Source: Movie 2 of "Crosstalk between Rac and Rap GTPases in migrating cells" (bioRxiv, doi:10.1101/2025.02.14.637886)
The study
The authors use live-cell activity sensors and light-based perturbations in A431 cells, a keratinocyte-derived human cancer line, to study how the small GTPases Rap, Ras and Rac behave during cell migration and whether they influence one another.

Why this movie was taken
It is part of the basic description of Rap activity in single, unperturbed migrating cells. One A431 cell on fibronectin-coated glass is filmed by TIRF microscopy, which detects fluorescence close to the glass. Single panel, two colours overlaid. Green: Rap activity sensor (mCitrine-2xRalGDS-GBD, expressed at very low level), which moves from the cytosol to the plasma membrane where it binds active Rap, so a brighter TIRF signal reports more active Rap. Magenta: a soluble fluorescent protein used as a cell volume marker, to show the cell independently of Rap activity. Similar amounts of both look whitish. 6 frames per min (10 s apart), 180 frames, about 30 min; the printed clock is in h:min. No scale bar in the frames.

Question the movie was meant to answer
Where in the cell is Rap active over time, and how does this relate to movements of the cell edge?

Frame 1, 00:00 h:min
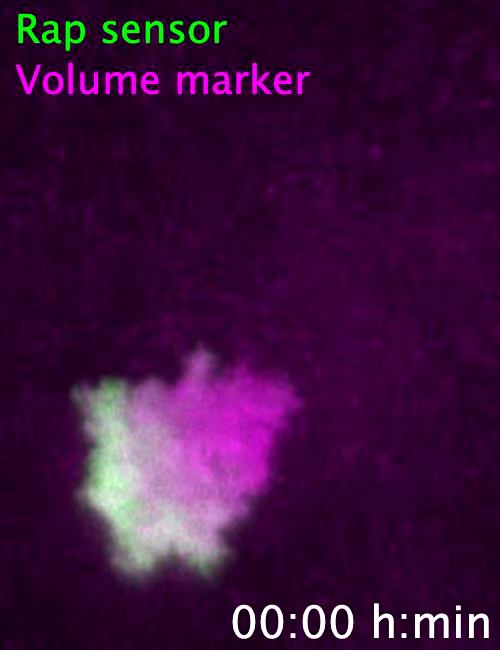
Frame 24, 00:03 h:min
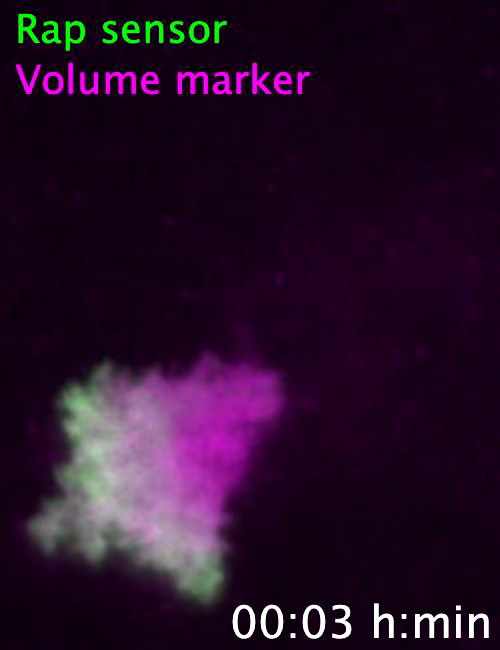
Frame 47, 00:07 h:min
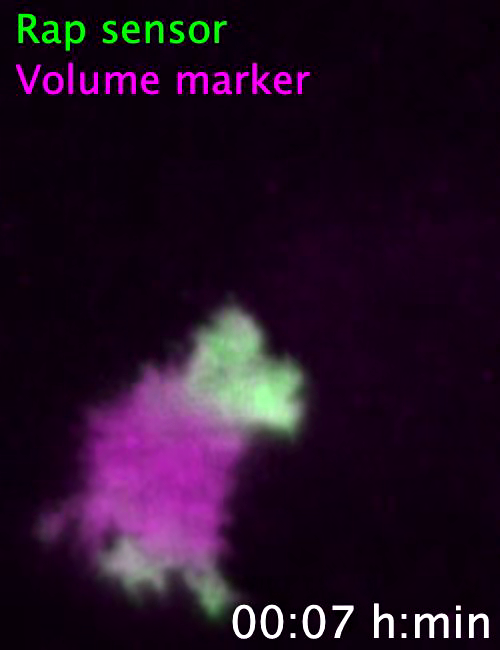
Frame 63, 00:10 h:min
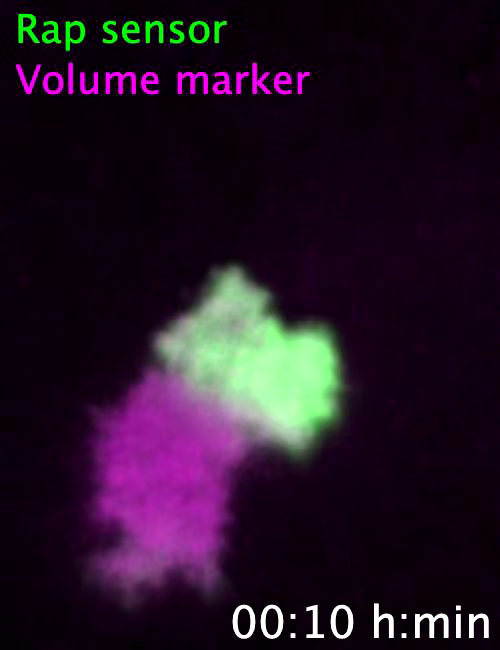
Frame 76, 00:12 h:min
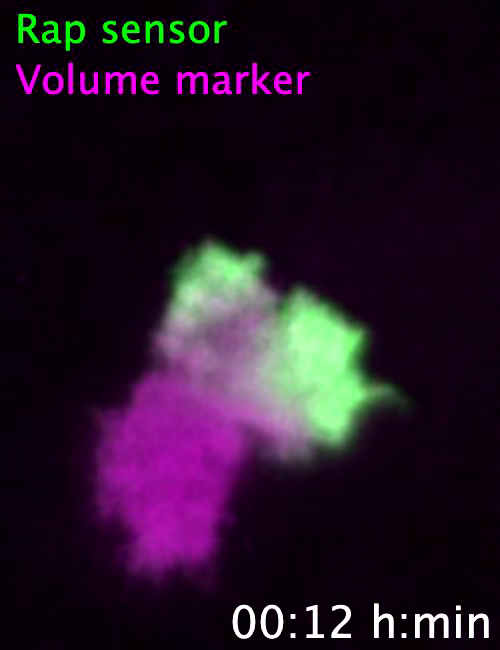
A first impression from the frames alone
Polarity reverses through a two-pole state, with new Rap activity arising in the former rear instead of the active zone sliding round the edge. Frames: the old flank fades from about frame 26-31 while sensor rises at both the middle of the lower margin and the opposite corner (frames 31-36). The body between them stays Rap-poor. The lower rise brings no clear outward advance, while the opposite corner brightens with little movement and then expands sharply by frame 47. Inference: a Rap-poor rear is not locked off, and two distant sites can be excited almost together before one prevails. Rap could help select the new front here, unlike later surges where it follows protrusion. A shared upstream signal such as Ras or PI3K is possible.

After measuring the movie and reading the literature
Cell's Rap signal jumps from front to rear
As one migrating cancer cell turned round, the Rap signal at its old front dwindled to a patch on the lower edge while a separate patch lit up at the former rear corner, before that corner's outer edge moved out but while neighbouring edge was already slowly spreading.

What is missing first: this movie has no Rac, Ras or actin channel and no perturbation, so it cannot say whether Rap chose the new front. The evidence is one reversal in one cell, and a Rap lead over clear advance was found in 1 of 4 comparable events.

Rap helps cells adhere and, in this paper, can switch on Rac, which drives protrusion. When this A431 cell turned round, did Rap activity travel round the edge or appear afresh at the rear, and did it precede movement?

Two separated Rap-rich places are real. Between frames 25 and 31 the sensor/volume ratio on the old flank roughly halved, while the opposite corner rose from 0.2, reaching 0.77 at frame 37 and 1.76 at frame 51. The volume marker changed far less, so thickening does not explain it. No bright zone moved along the upper margin. From frame 38 to 53 two patches stood apart; by frame 59 only the corner remained.

Three details were wrong. The lower patch was already part of the old front, which shrank onto it. Its brightening came with a 12-pixel advance in a minute. The cell centre was not Rap-poor until after about frame 34. So the old zone slid and shrank, and a new one ignited.

Along the corner's right-facing edge, Rap rose for about 80-100 seconds before the edge advanced. But the adjoining top margin was already creeping outward, and a faint overlying process existed from frame 14, before any sensor in it. An automated search scored the nearest edge as slow rather than still. On average over frames 1-150, Rap followed motion by 90-100 seconds.

Coexisting poles appear in 2 of 3 other movies opened, and one took over in Movie 4. In both, signal and contact area grew nearly together.

The paper prints the before and after states in Fig. 1e without discussing the switch, and reports Rap before protrusion in Fig. 3a. The nearest known result is stimulated neutrophil reversal, where Cdc42 rises at the rear before the old front declines; spontaneous excitable Ras domains are known in Dictyostelium. What is left as new is a Rap time course through one spontaneous reversal, found in no paper in a limited search. It is a good example of familiar front switching. Recording Rap, Rac and edge together through many reversals would settle the order; activating Rap at the rear would test cause.

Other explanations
1. Protrusion first, Rap follows: the overlying process and slow top-margin spreading precede the corner rise and Rap lags on average; against, the brightest patch forms in established contact before the main advance. About 45%. 2. Shared upstream signal (EGFR, PI3K, Ras) drives both: untested here; the paper proposes growth-factor input. About 30%, overlapping the others. 3. Sliding active zone: true for the old front (135 deg fades first, then 180, then 225, ending at 240-255 deg), not seen for the corner; a weak diffuse link through the body is not excluded. About 10% for the corner. 4. Sensor released from the old flank: total sensor varies only about 11% over f20-f44 and right-body G rises 59 to 76, so it may add to the faint f28-32 rise, but not the fourfold corner ratio rise by f36. About 10%. 5. Thickness, focus or display artefact: volume marker nearly flat, little added green saturation before about f48. Under 5%.

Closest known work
Nearest: PMC8595366 (opened, passages): optogenetic reversal of HL60 cells; Cdc42 rises at the stimulated rear before the original front declines; weak rears are permissive, strong rears refractory. Same: rear ignition with a transient two-ended state. Differs: Cdc42, imposed stimulus; here the old front fades first or together. Source preprint 10.1101/2025.02.14.637886 (opened): same cell, Rap before and long after protrusion; reversal not described. PMC6432713 (opened, passages): spontaneous excitable Ras-GTP domains and waves in Dictyostelium. PMC13279283 (opened, passages): Rho contraction triggers Rac at the opposite side. PMC12377714 (opened, passages): front-biased Ras/Rac1 in collective MDCK migration. PMC10724141 (abstract only): same group's Rac/Rho protrusion-retraction work. Left as new: the Rap time course through one spontaneous reversal in a mammalian cell, from a limited search.

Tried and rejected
Rejected: thickness; continuous zone along the upper margin; saturation; clean Rap-before-any-protrusion; two newly excited sites (the lower one is old front). Ignition search: Movie 2, f40 corner event, edge +4.2 px before and +17 px after; Movie 2, f41 top margin, +3.4 and +5.4 px, ratio then fades 0.81 to 0.62; Movie 3, f12, +2.2 and +4.0 px; Movie 3, f106, +4.6 and +6.4 px, so already moving. Inert control sensor gave 0 events, a weak control because its ratio is nearly uniform. Rough scale from figure bars (about 8 px/um Movie 2, 5 px/um Movie 3): only the f40 event is below 0.5 um/min before and clearly above it after. Movie 4 was not in this search (no volume marker). Its angular kymograph failed where the mask was missing and was replaced by ROI traces. My velocity correlation was weak for the Movie 3 Rap cell (0.15, no interior peak) and 0.09 for its control sensor, so Movie 3 is not used for lag. Movies 5 and 6 not opened (light-perturbed cells).

